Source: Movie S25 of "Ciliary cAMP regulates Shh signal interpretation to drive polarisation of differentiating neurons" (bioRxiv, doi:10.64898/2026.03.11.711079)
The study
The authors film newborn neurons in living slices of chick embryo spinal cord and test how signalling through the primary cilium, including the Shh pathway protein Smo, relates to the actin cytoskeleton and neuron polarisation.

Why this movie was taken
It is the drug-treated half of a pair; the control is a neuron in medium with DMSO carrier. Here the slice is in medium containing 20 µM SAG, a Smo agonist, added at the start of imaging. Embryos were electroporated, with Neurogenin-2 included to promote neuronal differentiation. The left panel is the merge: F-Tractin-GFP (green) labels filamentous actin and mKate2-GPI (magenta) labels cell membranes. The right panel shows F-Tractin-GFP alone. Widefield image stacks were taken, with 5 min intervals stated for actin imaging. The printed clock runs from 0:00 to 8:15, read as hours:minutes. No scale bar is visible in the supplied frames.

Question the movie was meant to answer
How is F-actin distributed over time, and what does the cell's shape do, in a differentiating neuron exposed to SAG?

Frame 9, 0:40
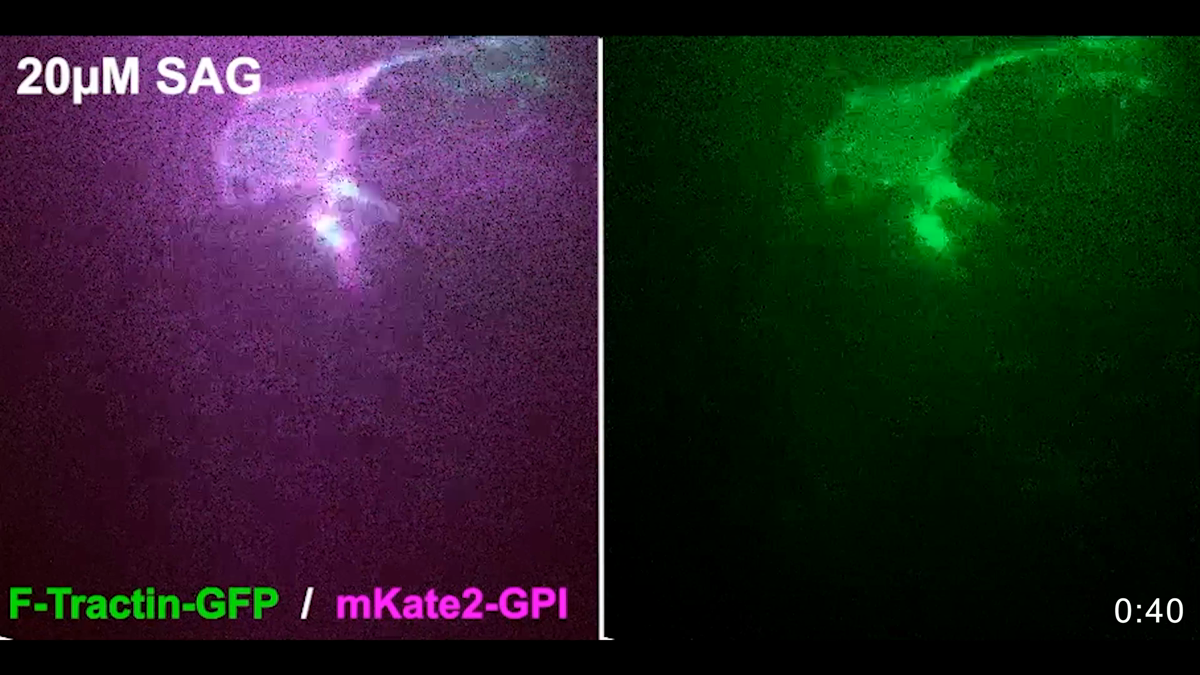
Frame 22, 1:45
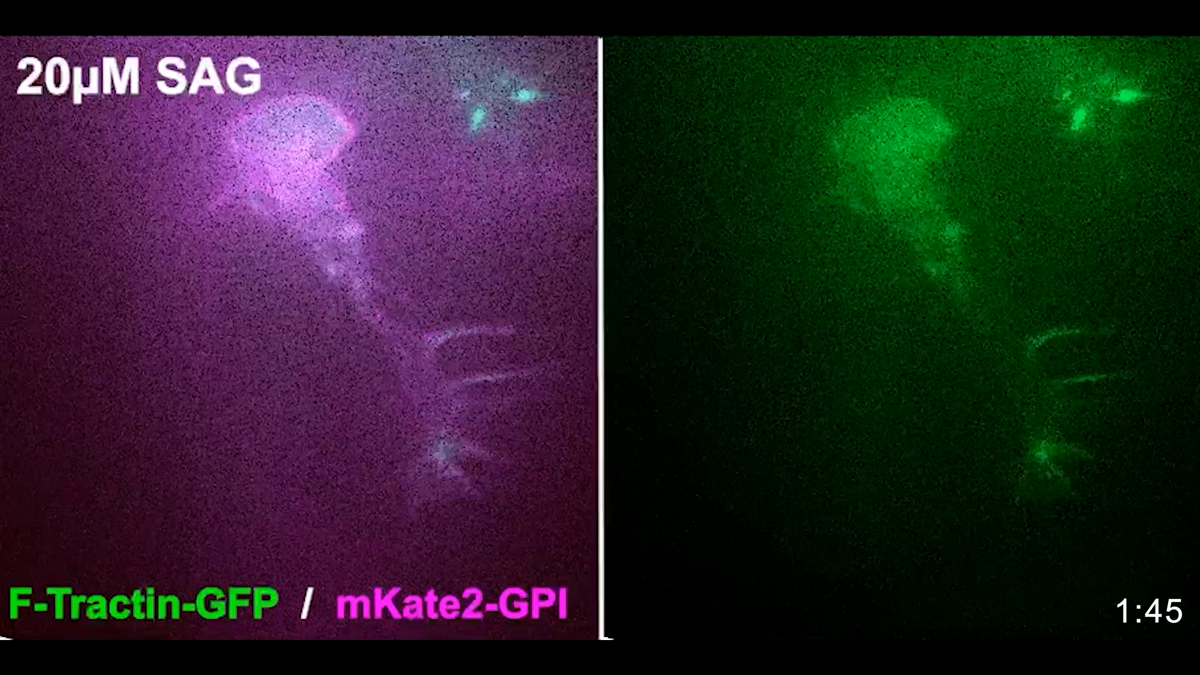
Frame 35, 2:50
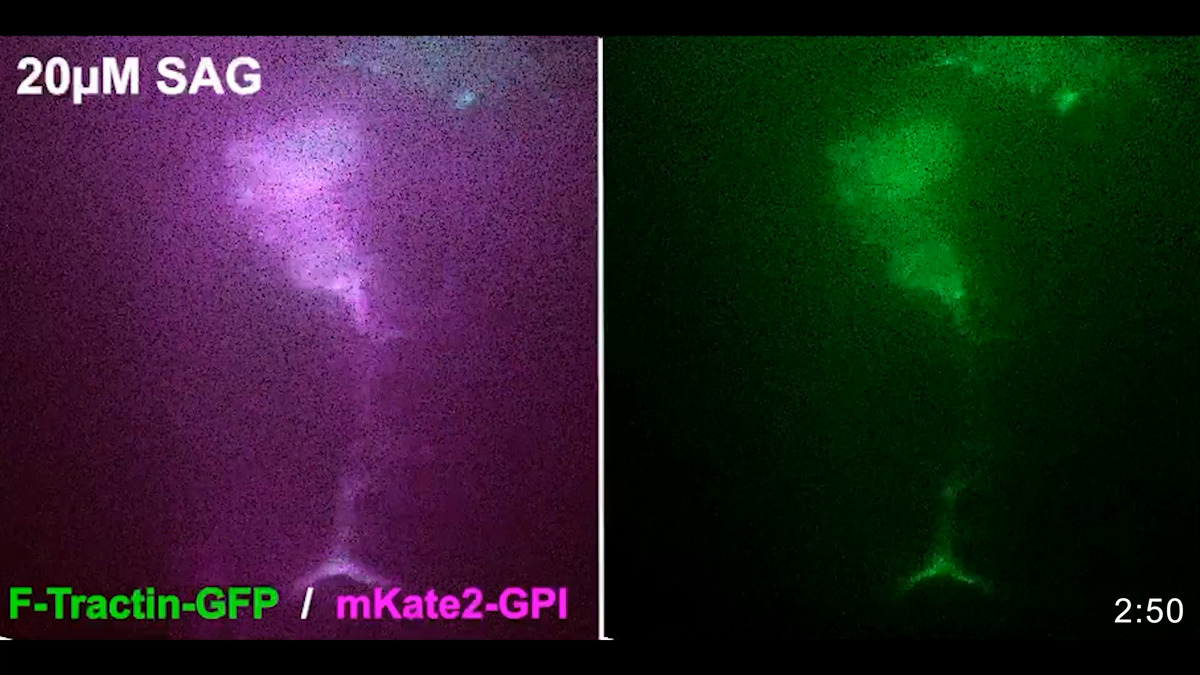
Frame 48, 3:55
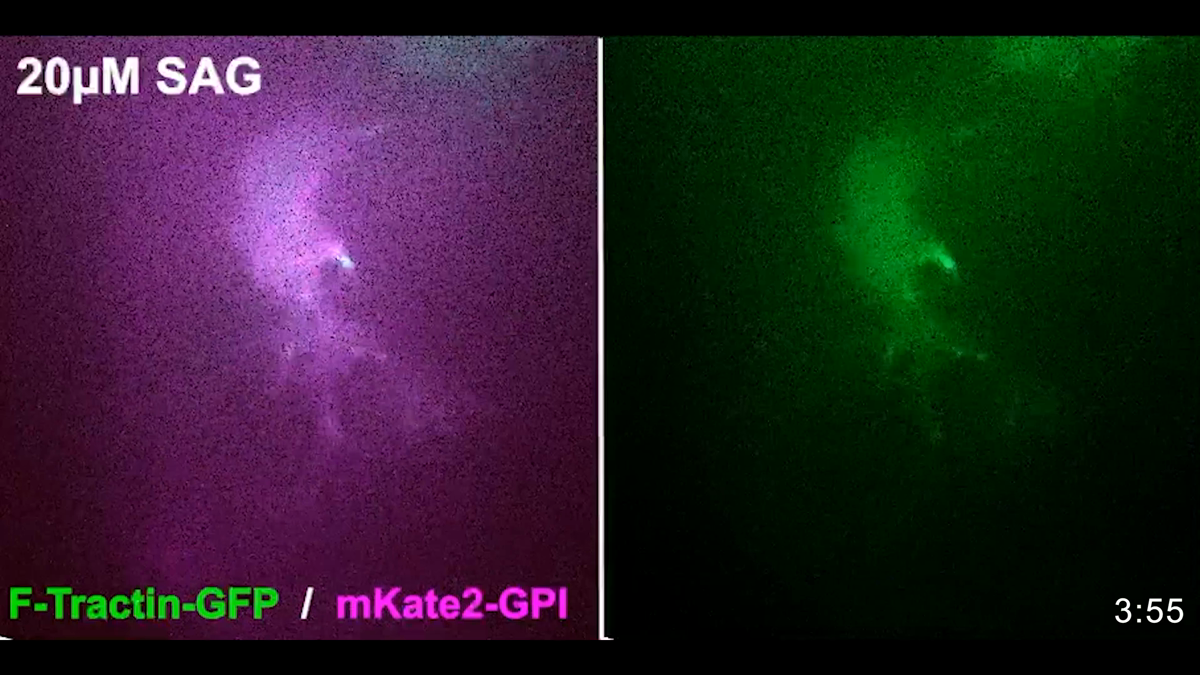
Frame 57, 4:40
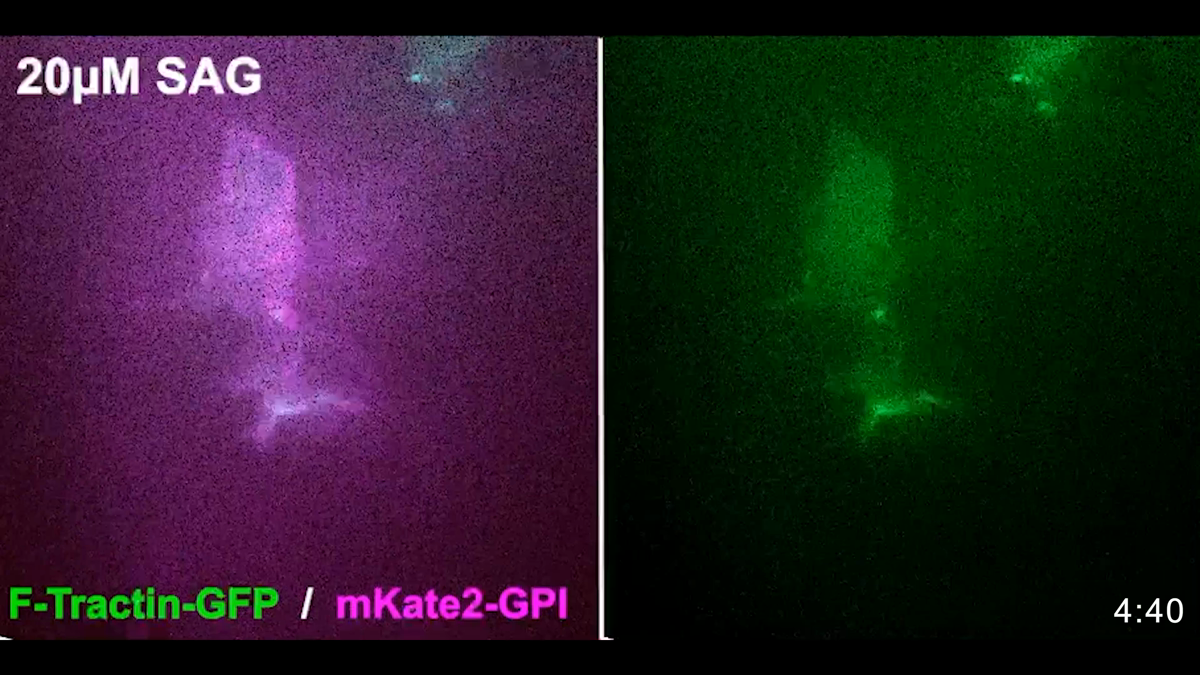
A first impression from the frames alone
The neuron polarises twice in SAG and loses the process each time. Seen: one process dominates by 1:45, is largely lost by 3:55, is rebuilt from the same end by 4:40 to 6:35, and loses its growth cone at 7:10 to 7:25. Initiation, elongation and growth cone formation all work, so the defect looks like failed stabilisation, not failed actin assembly. The speed (minutes, within hours of adding drug) would suit a direct cytoskeletal action better than slow transcription, but this is inference. The control neuron kept one process, with one cell in each condition. Blur limits the second loss.

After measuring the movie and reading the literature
SAG-treated neuron grows and loses unstable processes
With its Hedgehog receptor Smo switched on by a drug, one young spinal cord neuron built a long axon-like process, pulled it back within about 20 minutes, then built and lost another, which is the instability the authors themselves report for most treated cells.

First, what could not be tested. The claim that SAG prevents stabilisation, and by a direct cytoskeletal route, needs washout, a Smo antagonist, a transcription block, a microtubule marker and collapse rates per cell. None is in these movies. What follows is morphology in one treated neuron, with four usable comparison movies.

A newborn spinal neuron normally builds one ventral axon and keeps it. In Movie S25 the neuron grew two long processes and lost both (2 of 2). The first emerged at about 0:50, stayed long until 3:30, then drew back in about 20 minutes. Actin and membrane signals vanished from the distal region together (624 and 648 px to zero), with the tip followed inwards frame by frame, so this is retraction and not defocus. A new growth cone stood on the stump by 4:20. Its process lost its growth cone at 7:20-7:25 and faded by 8:10, but blur and soma movement weaken this second loss. A shorter process had already gone by 0:45, so there were at least three attempts; that early loss need not be a drug effect.

Two of three perturbed movies show similar cycling: a second SAG neuron and a GPR161-depleted neuron. The third grew no axon and cannot test it. Neither of two controls lost its axon.

The best reading is failed maintenance, and it is the authors' own: unstable axon-like projections in 25 of 30 SAG cells, against 34 of 49 normal DMSO cells, citing this movie. Fig 5B' shows this cell and its first collapse; Fig S6B' shows it again in a colour map. The panels labelled 2h 00min in these two figures are not the same image, and the one in Fig 5 matches the movie at 3:00.

Two ideas failed. Speed does not favour direct action: collapse began at 215 minutes, near the 200-minute mean recovery of the Gli reporter in SAG. Nor does the proximal side branch predict collapse: earlier branches in this cell and one in the DMSO neuron were not followed by it.

The same laboratory had shown axon collapse within about 3-4 hours of cilium or Smo disruption, and cortical neurons cycle neurites before polarising. What remains unreported is the second cycle and regrowth from the stump, clear once in one cell. Scoring the authors' existing 30 SAG and 49 DMSO cells would settle whether it is general.

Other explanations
1. Normal pre-polarisation cycling, at most prolonged by SAG: about 0.2 for this cell. For: loss at 0:45; neurite oscillation known in cortical neurons; 15/49 DMSO cells not normal. Against: 2 of 2 control movies keep one axon.
2. Left the focal volume: under 0.05 for the first loss (inward tip track in both channels; 40-50 sections at 1.5 um); about 0.25 as contributor to the second.
3. Phototoxicity or slice decline: about 0.1. For: late blur, soma movement, membrane dots. Against: regrowth after first loss; controls stable to 6.5 h and over 9 h.
4. Repulsion at a ventral boundary: about 0.1, untested; both processes stopped at similar image depth (y about 565-590).
5. Direct actin action versus Gli transcription: cannot be separated.
(Rivals can overlap.)

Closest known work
Nearest: source preprint 10.64898/2026.03.11.711079 (opened): same cell, same conclusion; left as new only the second cycle and its timing in one cell. PMC7252506, same laboratory 2020 (opened): same slices; cilium disruption, cyclopamine or PP2 collapse axons, mostly within 3-4 h; blocks rather than activates Smo, no regrowth in the passages read. PMC13538037 (Nature 2026; opened): oscillating neurite growth and retraction with somatic actin waves before polarisation; cortical neurons, no SAG or cilia. Abstracts only, not opened: PMC4805541 and PMC5741660 (actin waves, transient growth cone retraction), PMC6584357 (transient protrusions of zebrafish spinal neurons before the axon), PMC4736029 (Hedgehog inhibition, cAMP and cortical axon growth).

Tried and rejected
Focus or bleaching for the first loss: rejected. Proximal branch as trigger or predictor of collapse: came out against. Speed as evidence for non-transcriptional action: came out against. Membrane-channel tracker: locked onto text. S7 as a repeat: not testable. Early S13 loss as a repeat: dropped, may be apical process retraction. Searches for SAG-induced axon retraction or branch replacement: no nearer match.

